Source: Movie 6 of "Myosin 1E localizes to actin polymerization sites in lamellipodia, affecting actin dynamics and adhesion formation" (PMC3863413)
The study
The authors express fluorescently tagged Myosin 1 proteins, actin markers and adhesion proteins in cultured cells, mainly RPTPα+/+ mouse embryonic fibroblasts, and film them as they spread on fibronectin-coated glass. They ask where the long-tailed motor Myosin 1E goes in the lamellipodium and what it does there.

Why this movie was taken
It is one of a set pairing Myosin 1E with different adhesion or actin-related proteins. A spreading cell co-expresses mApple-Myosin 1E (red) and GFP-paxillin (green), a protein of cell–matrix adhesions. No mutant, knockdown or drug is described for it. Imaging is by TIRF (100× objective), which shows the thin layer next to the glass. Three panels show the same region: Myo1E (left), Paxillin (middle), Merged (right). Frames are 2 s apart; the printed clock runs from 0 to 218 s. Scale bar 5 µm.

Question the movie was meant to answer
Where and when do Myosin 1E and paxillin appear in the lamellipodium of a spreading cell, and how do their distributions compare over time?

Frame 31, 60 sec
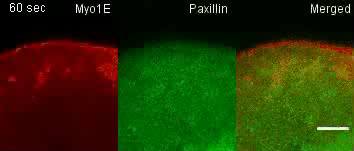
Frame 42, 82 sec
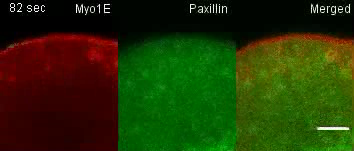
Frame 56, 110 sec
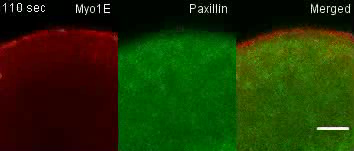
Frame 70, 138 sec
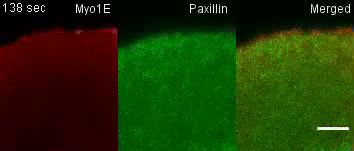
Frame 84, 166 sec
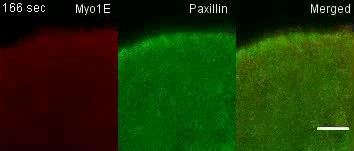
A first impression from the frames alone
Myosin 1E's rim tolerates a threefold slowing but breaks up near arrest, last where the edge advanced last. Seen: the rim stays continuous while advance falls from about 0.1 to 0.03 µm/s. It opens gaps at and just left of the crest at about 122 to 126 s, when advance there nearly stops, and lasts longest on the right flank, which still gained 0.3 to 0.5 µm. Inference: rim occupancy behaves more like a threshold than a quantity proportional to speed, as expected if Myosin 1E needs some ongoing actin assembly or a membrane state that collapses at arrest. Bleaching should not produce this regional order, but ruffling out of the TIRF layer or compression of a dim signal could.

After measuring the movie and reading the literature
Myosin 1E's edge band fades as spreading stops
In one spreading cell, a motor protein called Myosin 1E builds up along the front edge as it slows and then fades unevenly around the time each part stops; the source paper already describes the rise and fall, and a second cell kept its band after stopping, so a general speed threshold is not shown.

No membrane marker or actin-assembly marker was filmed with this cell, so the cause of the band's loss cannot be settled here. What can be settled is the sequence, in one cell.

Myosin 1E forms a thin band along the front. As the edge slows from about 0.1 µm/s towards zero, the band brightens relative to the interior: contrast falls with speed in 7 of 7 margin blocks, in both panels. Occupancy is therefore not proportional to speed, as the first reader said. By 120-124 s the band is gone at the crest while both flanks keep it, and the right flank, the last to stop, is the last to lose it.

The timing is less clean. In the Myo1E panel, half-loss lies within 8 s of local arrest in 7 of 7 blocks, but in the Merged panel in only 3 of 7. The gap opens at about 98-108 s right of centre, before the stated 122 s and while the edge still creeps; its borders match compression blocks, and a compression refresh at frame 61 sharpens it. The link between loss and arrest changes from rho 0.75 to 0.05 with the speed cut-off and edge channel. At fixed times, contrast versus speed across blocks gives permutation p of 0.12 and 0.047 in the two panels, and the relation rests on the right-hand block. A local link to stopping is likely; a threshold is not shown.

Movie 1, confocal and one other cell, tests whether stopping suffices. In 55 of 63 sectors with sustained arrest the band keeps at least 80% of its intensity 30 s later, and in 0 of 70 does it fall below half by then. Three of 70 fade by the end, and late contrast, though not intensity, still rises with speed. Movie 3, a TIRF film, loses its band as the margin turns ragged, but 2 of 7 blocks lose it while still advancing. That the TIRF films lose the band and the confocal one keeps it would fit the edge lifting from the glass; this is inference, from different cells.

The source paper states that edge Myosin 1E rises to a maximum and declines as the lamellipodium stops and constricts back, cites this movie, and plots one position in Fig. 2F; Fig. 1J shows the peak in confocal. Fig. S4D is a single still. Only the side-to-side order is left as new, in one compressed movie.

Verdict: observation partly confirmed; 'not proportional to speed' supported; a threshold tied to assembly untested here and not general; core behaviour already in the paper.

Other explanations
1. Speed or assembly threshold: about 15% as a cause. For: 7 of 7 blocks lose the rim within 8 s of local arrest (Myo1E panel); occupancy is clearly not proportional to speed. Against: 3 of 7 in the Merged panel; other speed cut-offs and the red edge give rho 0.05-0.52; at fixed times, contrast versus speed across blocks is r 0.40 (permutation p 0.12) or 0.50 (p 0.047), and without the right-hand block -0.16 to 0.17; Movie 1 retains the rim at arrest. Actin assembly was never measured here, and an arrested edge may still assemble actin against retrograde flow.
2. Edge lifting or ruffling out of the TIRF layer as main contributor: about 30%, nested in the best explanation. For: ragged margin; paper shows TIRF-periodic but steadily accumulating epifluorescence signal. Against: paxillin just inside does not dim; no membrane marker.
3. Compression as full cause: about 5%. It shapes gap borders and timing, but loss is in both panels and Fig. 2F.
4. Bleaching as main cause: about 3%. Interior mean 82-96 until about 130 s, then 51 by 210 s; it cannot easily change the rim/interior ratio or the order.

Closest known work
Nearest: PMC3863413 (opened; source). Same: rise during slowing, peak, loss on stopping/constriction, membrane control in another cell. Left as new: only the side-to-side order in one cell and its timing against local arrest. PMC7177449 (opened, keyword passages; long-tailed class I myosin review): no rim-versus-speed result in those passages. PMC4543927 (opened, keyword passages; Lamellipodin at the leading edge through actin binding): different protein, no arrest threshold in those passages. PMC4766498 (abstract in search only, not opened): Rho GTPases in protrusion and retraction. Searches 18, 19, 28-32 returned no Myosin 1E threshold test; the search covers titles and abstracts only.

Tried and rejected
My first draft called the left flank a decisive counterexample. Withdrawn: with the paxillin edge it stops at 118 s (below 0.005 µm/s) and loses half its excess at 126 s, only an 8 s lag; only the red edge, which is biased by rim dimming, puts arrest at 108-112 s. The draft's statement that loss follows time and not local arrest was also too strong. Fixed-threshold red edge replaced by adaptive and paxillin edges. Ten-bin rho 0.78 is not treated as significant since bins share compression blocks. Movie 1 rim/interior ratio not used alone because the interior falls. Movie 2 contrast was noisy; outer bands of Movie 4 held no usable edge; Movie 3 edges failed late.

